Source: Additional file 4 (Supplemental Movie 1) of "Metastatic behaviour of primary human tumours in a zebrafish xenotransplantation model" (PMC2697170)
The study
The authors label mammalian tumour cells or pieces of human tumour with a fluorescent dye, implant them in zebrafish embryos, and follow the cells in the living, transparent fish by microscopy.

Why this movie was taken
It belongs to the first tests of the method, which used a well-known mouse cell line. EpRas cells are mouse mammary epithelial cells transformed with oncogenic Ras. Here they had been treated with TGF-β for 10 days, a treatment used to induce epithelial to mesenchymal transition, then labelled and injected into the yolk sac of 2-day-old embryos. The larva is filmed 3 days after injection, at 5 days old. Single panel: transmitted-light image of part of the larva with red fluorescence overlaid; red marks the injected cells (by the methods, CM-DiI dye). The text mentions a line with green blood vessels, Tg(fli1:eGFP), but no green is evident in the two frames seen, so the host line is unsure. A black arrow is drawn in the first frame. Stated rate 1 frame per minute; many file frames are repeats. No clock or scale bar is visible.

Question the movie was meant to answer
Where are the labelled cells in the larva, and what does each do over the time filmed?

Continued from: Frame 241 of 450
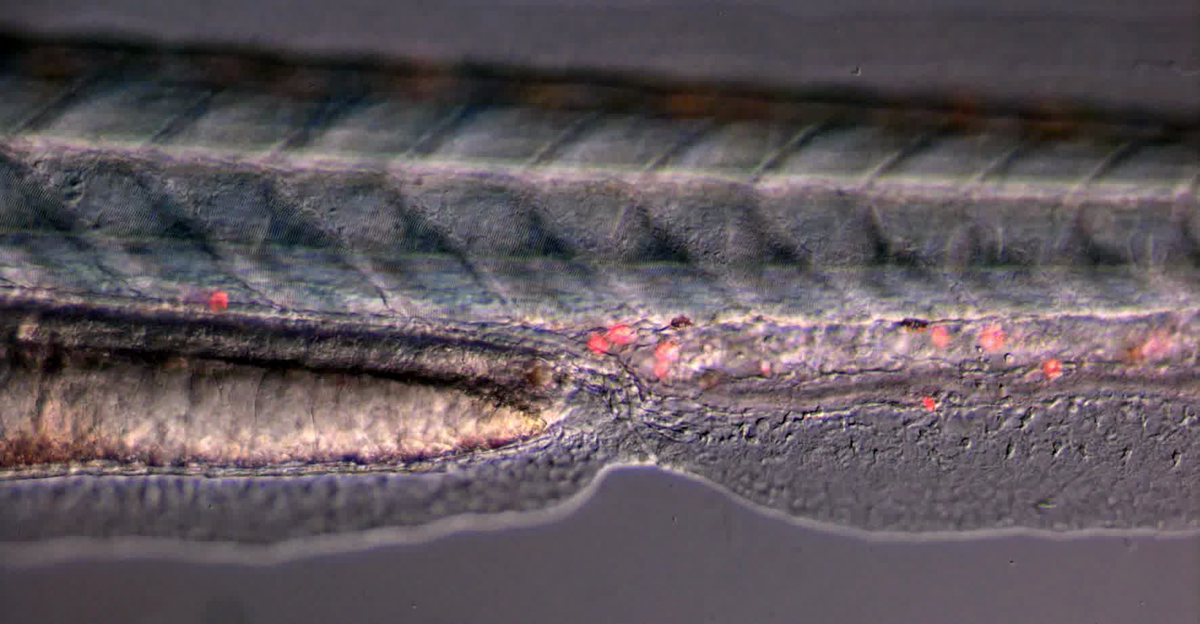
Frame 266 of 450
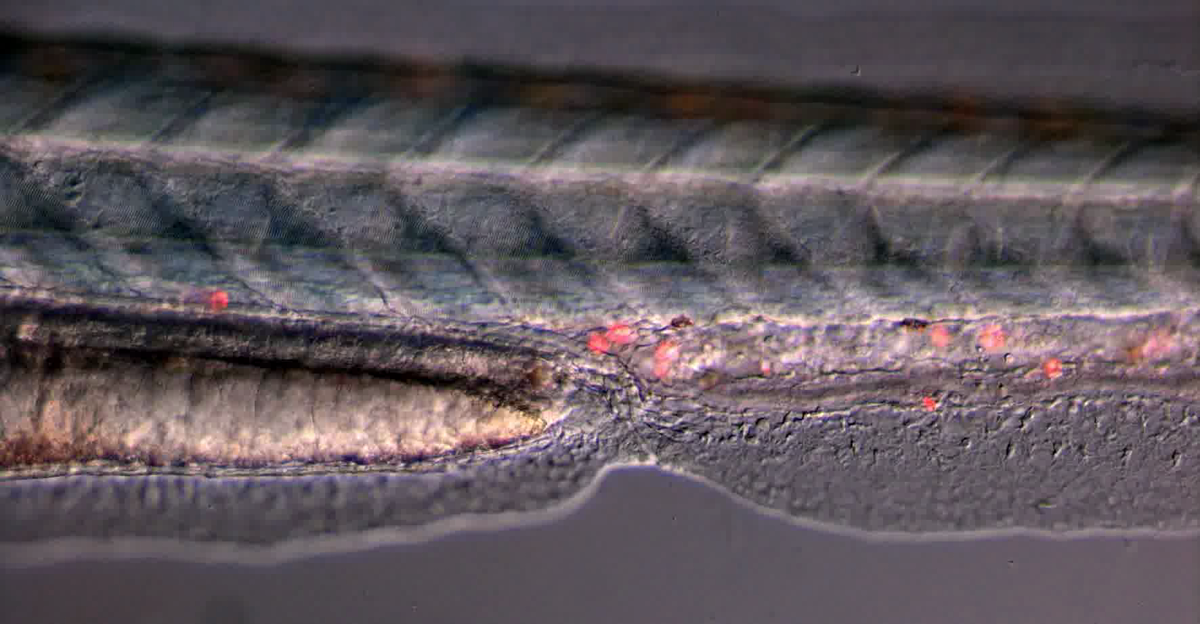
Neither the larva nor its labelled cells visibly change over this interval. The leading cell of the vent group, its upper neighbour, the main mass and the spot at the lower edge of the tail tissue all keep their places and outlines, as does the fine grain of the presumed venous and blood-forming tissue. This is most likely one recorded moment held again, so it doesn't show that the leading cell has stopped, or that the small spot has now lodged.

The held image does show the leading cell and its neighbour touching or overlapping at the narrowing where the ventral tail tissue meets the upper side of the gut. If they are at the same depth, they may be following one path, probably along the vein or gut margin, but contact in projection doesn't establish that they adhere or move together. The next real step should show whether they advance as a pair or separate.

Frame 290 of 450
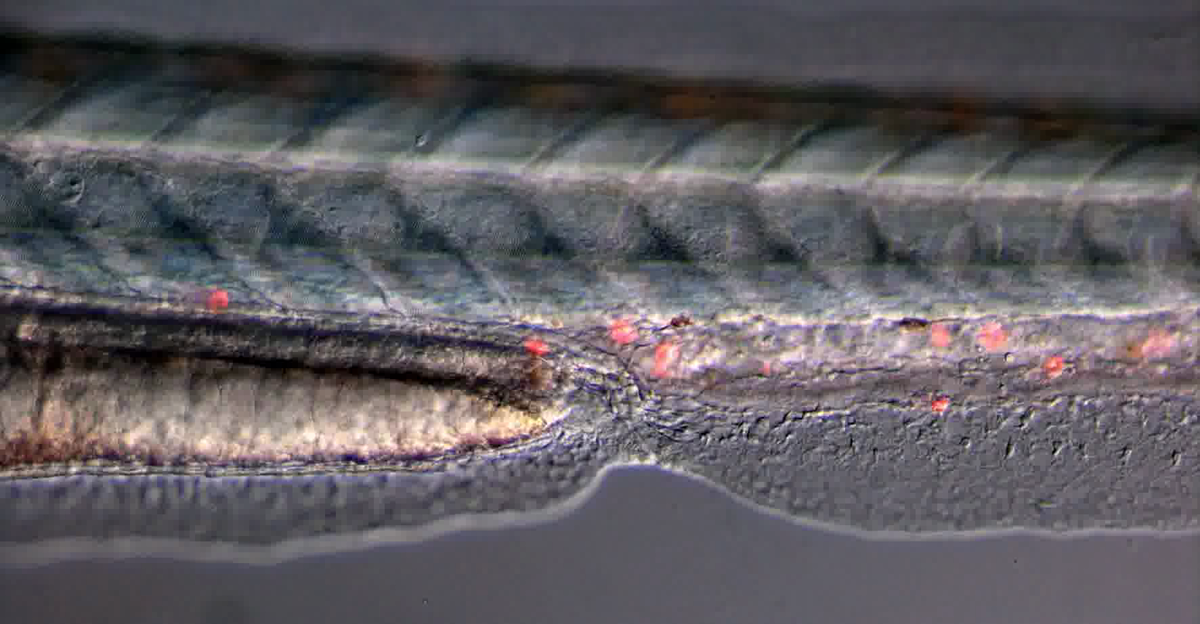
The vent group's leading cell has separated from its neighbour and advanced alone. At the one new recorded moment, its former site is empty, and a compact CM-DiI-labelled cell lies two to three cell widths headward, against the gut's upper margin. The larva barely moves. They are most likely the same cell, although the jump wasn't witnessed. Its upper neighbour and the main mass stay put, so the earlier contact probably didn't reflect firm adhesion or coordinated movement as a pair.

This is the second labelled cell to appear on the gut margin ahead of this group, which strengthens the case for a shared route, perhaps a vein or the tissue alongside the gut. The larger step could reflect faster crawling or a push from venous flow, in a tumour cell or a dye-laden macrophage.

The spot at the lower edge of the tail tissue shifts tailward by about half its width, opposite to its earlier headward displacement. That suggests local wandering or loose tethering rather than directed migration.

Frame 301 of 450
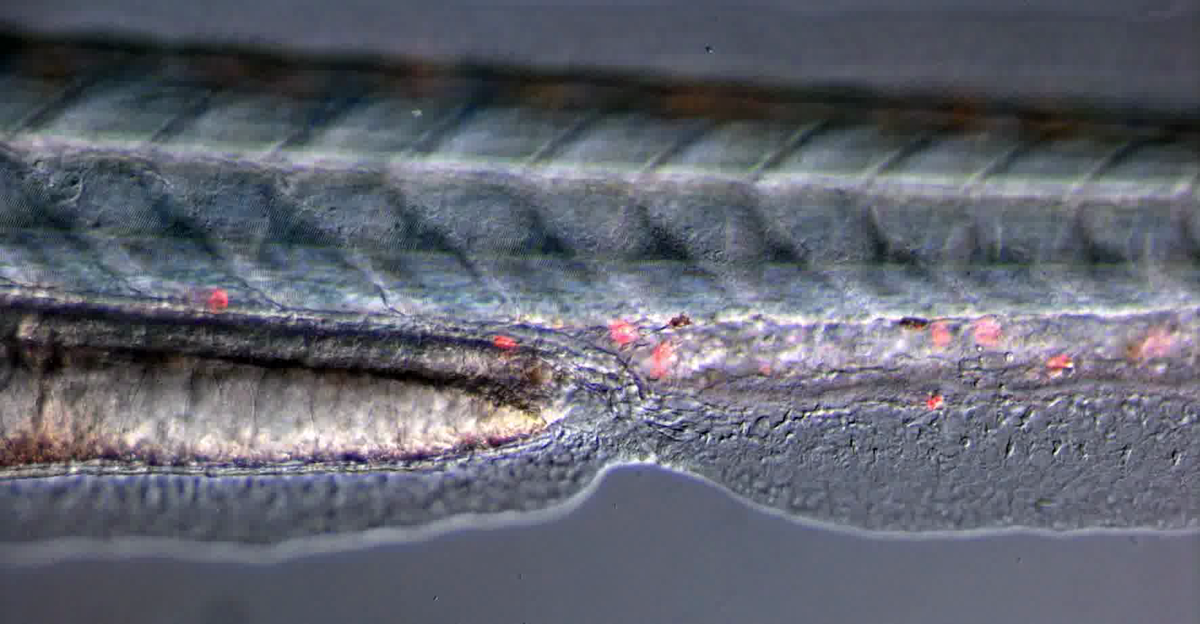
The leading cell keeps travelling headward along the gut's upper margin and is now lengthening along its route. It advances about one and a half cell widths while the gut, muscle and the labelled cell farther headward above the gut hold still. It also changes from compact to a flattened, elongated form lying parallel to the margin. It now resembles the earlier streak, which makes it more plausible that the streak was also a cell from the vent group stretching as it entered this path.

An EMT-primed cell probably lengthens like this by protruding at the front in a confined space, though shear on a cell rolling along a vein wall, or a migrating dye-laden macrophage, could look similar. A step this modest argues against free transport in blood, which would probably have carried the cell out of view.

The main vent mass and its upper neighbour stay put. Farther back, the lower-edge spot edges headward again and another cell flattens slightly, neither showing directed travel.

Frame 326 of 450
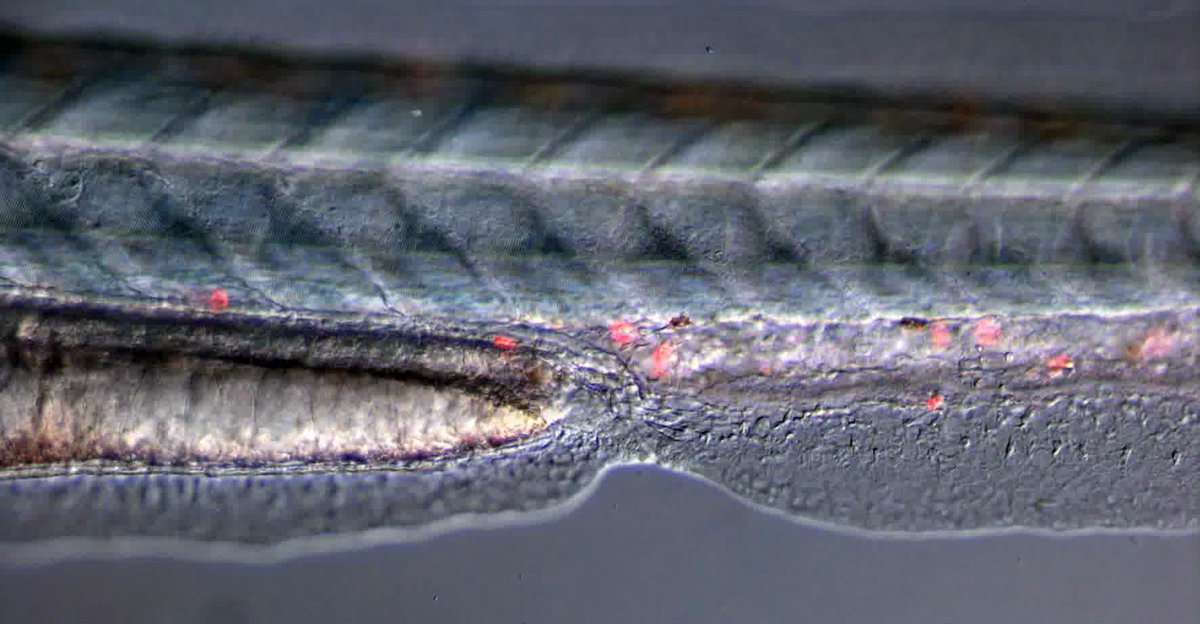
Neither the larva nor its labelled cells visibly change over this interval. The elongated leading cell, the vent group it left and the scattered tail cells all keep their places and outlines, as does the fine grain of the host tissue. This is most likely one recorded moment held again, so it doesn't show that the leading cell has stopped or attached to the gut margin.

The held image does show that cell overlying the dark upper border of the gut, slightly bellyward of the clearer strip beneath the muscle where the main vein probably runs. If the depths match, it could be crawling through tissue on the gut's surface or along the vein's floor, rather than moving in midstream. A projected view without labelled vessels can't settle this, nor whether it is a tumour cell or a dye-laden macrophage.

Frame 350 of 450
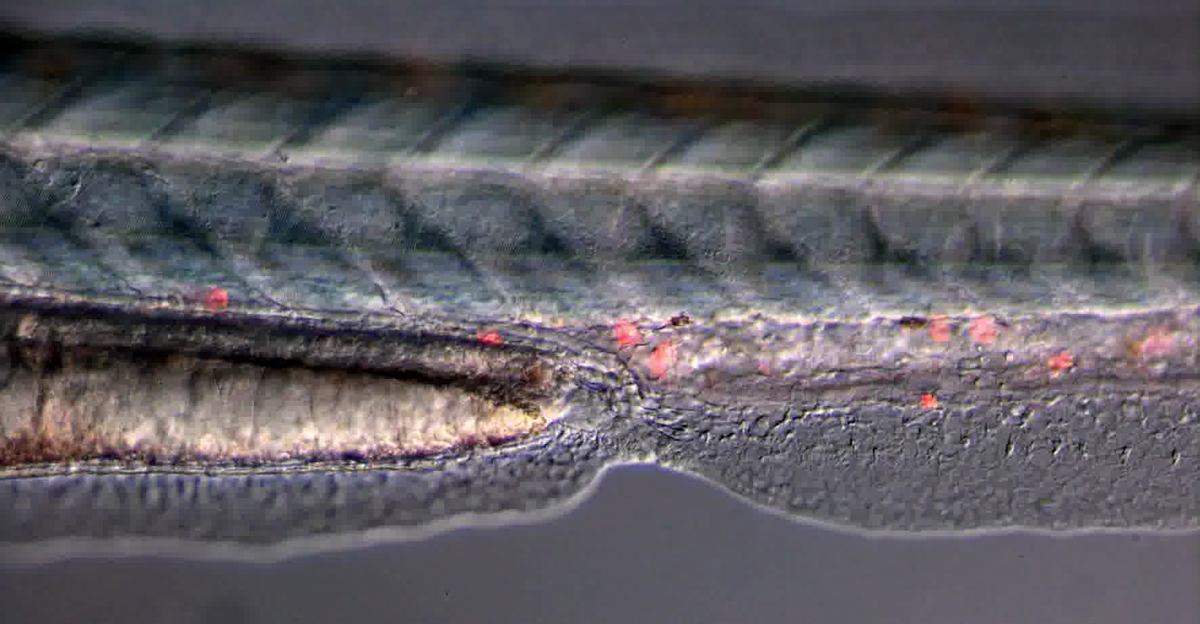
The leading cell continues headward along the gut's upper margin, still flattened along its route. At the one new recorded moment it has advanced by a little over half its length, following the margin's slope, while the gut, muscle and the labelled cell farther headward stay still. Keeping its heading and contact line over another short step fits crawling guided by a surface, probably the gut wall or the floor of the nearby vein, better than free transport in blood. The recorded moments are evenly spaced in the file and this step is shorter than the last two, so the cell has probably slowed. A dye-laden macrophage could still move this way.

The main vent mass holds its place. Its upper neighbour shifts slightly tailward and looks a little reshaped, so it isn't following the leader. The spot at the lower edge of the tail tissue edges headward again, by only about a quarter of its width; after its earlier reversal, this still suggests local wandering more than sustained migration.

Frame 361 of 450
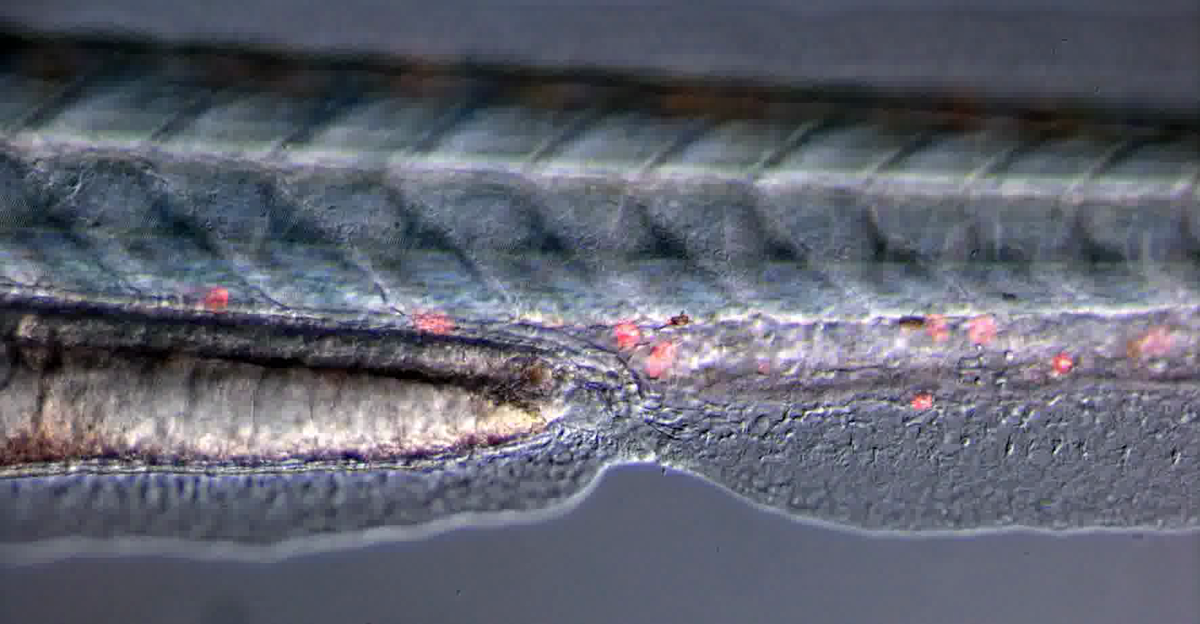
The leading cell speeds up and spreads as it continues headward, advancing about twice its previous length while the gut, muscle and other labelled cells barely move. My suggestion that it was slowing doesn't hold; its progress is uneven. It also moves off the gut's dark border into the clearer strip beneath the muscle, where the main vein probably runs, and its CM-DiI label becomes longer, broader and more mottled.

It now occupies almost exactly the site where the earlier streak was seen before vanishing. Two labelled forms from the vent group reaching and changing shape at one place makes a shared, anatomically fixed route more likely, and this may be where that route meets the vein or changes depth.

An EMT-primed cell could look like this if it extended a wide front over a less confined surface. Venous flow could equally have helped move a loosely attached cell along a vessel wall, and a dye-laden macrophage remains possible. The blurred, patchy outline could partly be a change in depth.

The labelled cell farther headward keeps its site. The vent mass and its upper neighbour still don't follow the leader. The spot at the lower edge of the tail tissue edges headward again, by roughly a third of its width.

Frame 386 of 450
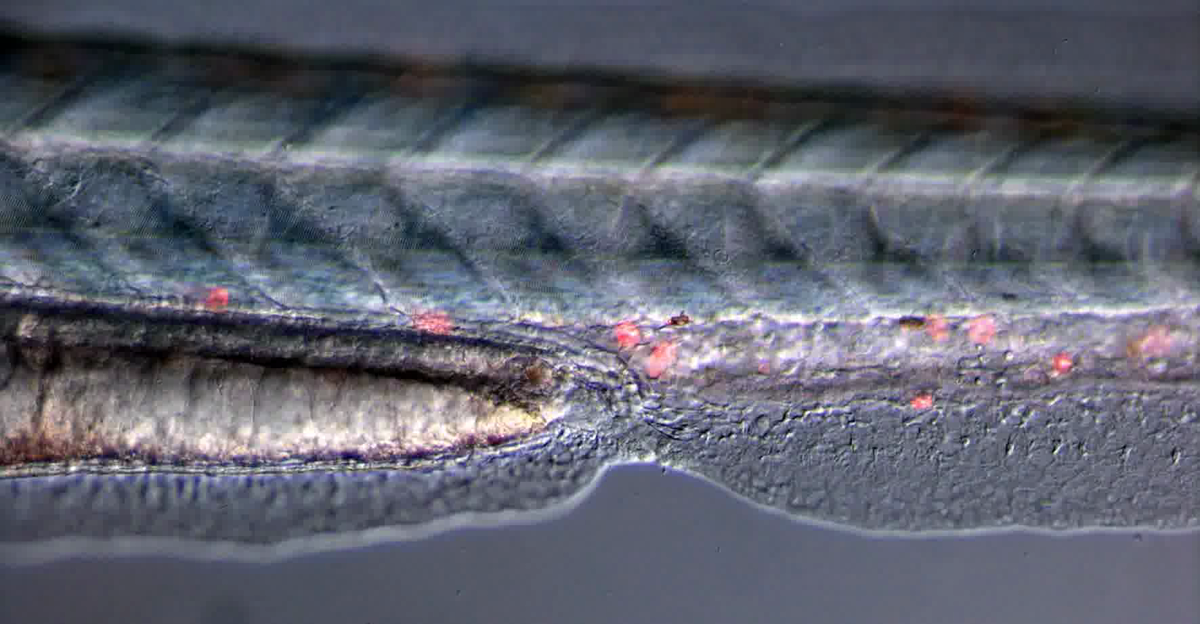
Neither the larva nor its labelled cells visibly change over this interval. The spread leading cell, the two members of the vent group, the scattered tail cells and the fine grain of the host tissue all keep their places and outlines. This is most likely one recorded moment held again, so it doesn't show that the leader has settled on the presumed vein wall or that its burst of speed has ended.

The held image shows no process or shed fragment that can be trusted on the muscle-facing side of the upper vent-group member; the faint marks there can't be told from tint on bright tissue and the neighbouring reddish pigment cell. The mass below is uneven, with an upper and a lower part of different texture. Early in the movie these parts were visible as two separate labelled spots, so it is probably two overlapping cells rather than one. That would matter if only part of it moves later.

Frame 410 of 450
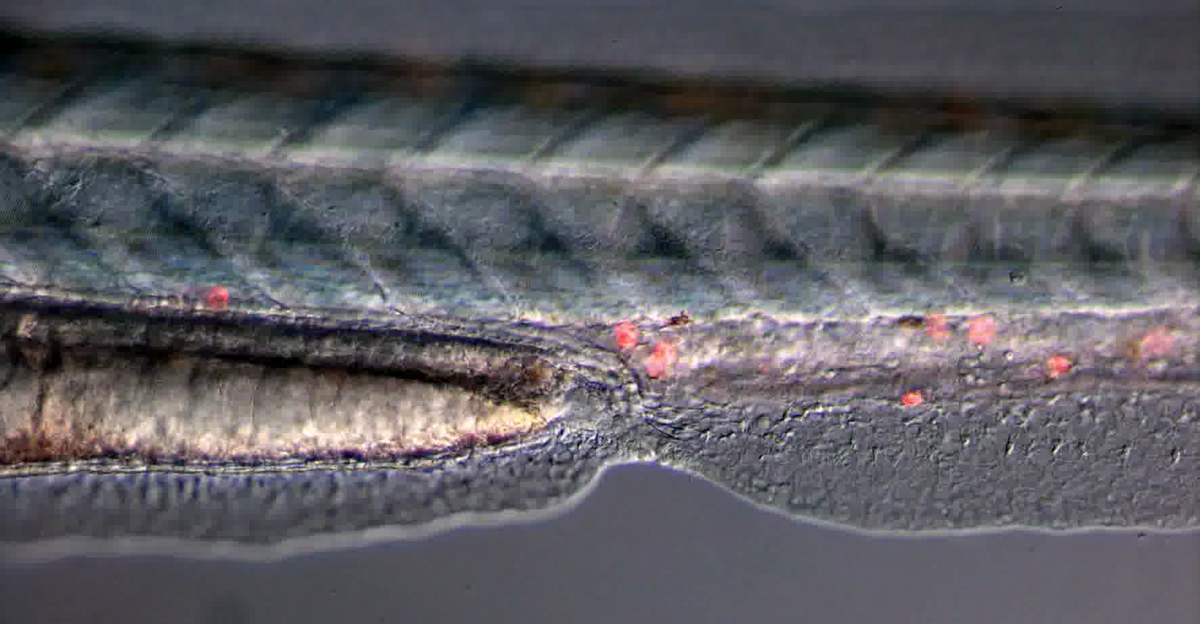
The leading cell has left the stretch above the gut: at the one new recorded moment its site is empty, and no new compact labelled cell appears farther headward. The gut margin stays sharp and the larva still, so neither body movement nor a large overall focus change explains the loss. At its earlier pace the cell should still be in view, so crawling along the same plane is unlikely. The earlier streak was also last seen at this very site, so something about the place itself may matter: cells may enter or be released into faster venous flow here and be carried toward the heart, or the route may dive out of the focal plane. A dye-laden macrophage could do the same.

The labelled cell farther headward holds its place, and its faint headward patch is unchanged, so it may be a process or an out-of-focus neighbour but shows no extension. The vent pair stays behind. The lower-edge tail spot again edges headward by about half its width, its fourth successive headward shift, so its recent movement looks more directional than the local wandering I suggested.

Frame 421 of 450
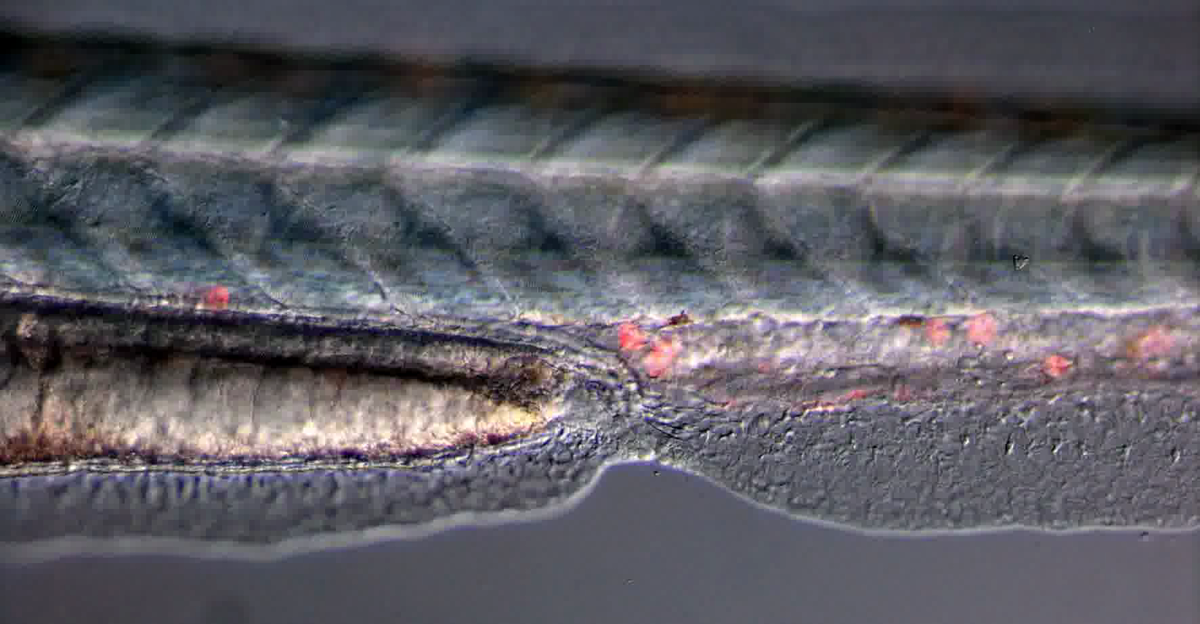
The spot at the lower edge of the ventral tail tissue gives way to a thin CM-DiI streak along the same margin, while the larva and gut stay still. The bright compact form is gone; a faint patch lies near its old site, a brighter thread stretches headward for several cell widths, and a fainter trace lies farther toward the vent. This is probably the spot's cell drawn out along its route, by protrusion or by flow in the caudal vein, leaving dye-bearing membrane behind. Fragmentation, different cells arriving, or a cell smeared by fast motion during exposure would also fit. A streak and a compact spot alternated here earlier, so reversible stretching along a vessel is plausible, and my stepwise crawling reading is less certain.

The upper member of the vent pair spreads tailward, narrowing the gap to the main mass, so it is reshaping rather than following the departed leader. The cell above the gut and the rear tail cells hold their places.

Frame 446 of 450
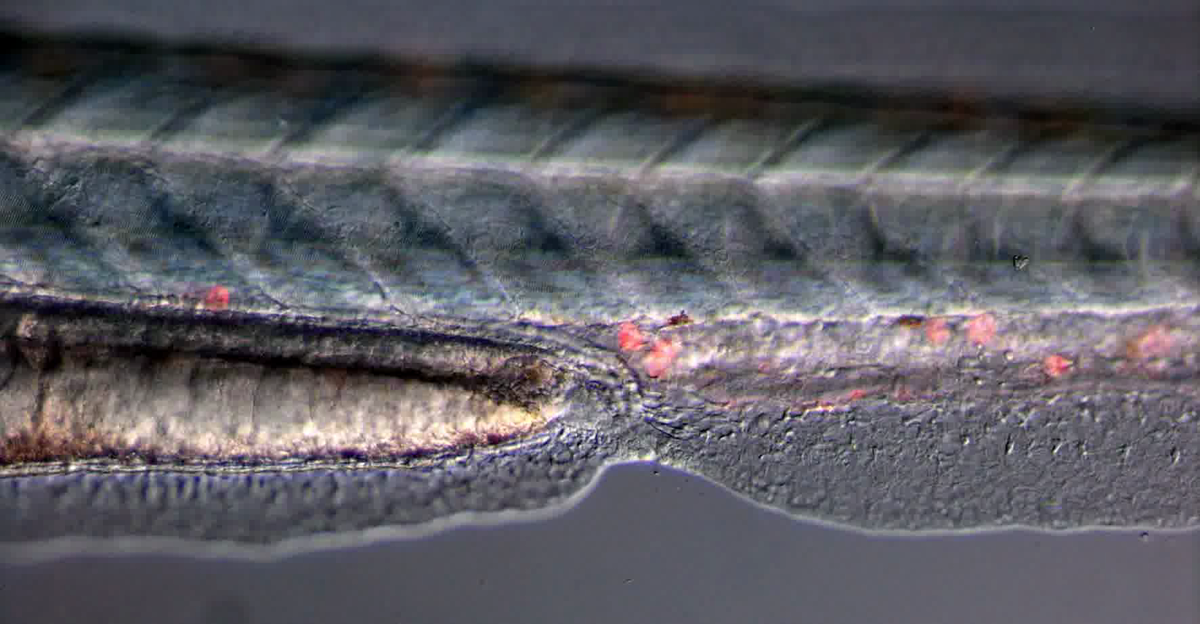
Neither the larva nor its labelled cells visibly change over this interval. The vent pair, the streak along the lower margin of the ventral tail tissue, the cell above the gut and the rear tail cells all keep their places, with only the fine detail sharpening as compression refreshes. This is most likely one recorded moment held again, so it can't show that the streak is a stable, attached cell rather than one caught in passing.

The held image does show the streak as uneven, aligned segments along the lower edge of a smoother band, probably part of the caudal vein, which in larvae bounds the blood-forming tissue on its belly side [PMC5105072]. That suits a cell or its membrane drawn out along the vein floor, though several cells in file would look similar.

As the movie nears its end, most labelled cells have stayed near their sites, while two labelled forms from the vent group moved headward and vanished from the same place above the gut. Whether those were tumour cells or dye-laden macrophages, and inside vessels or outside, remains unresolved.

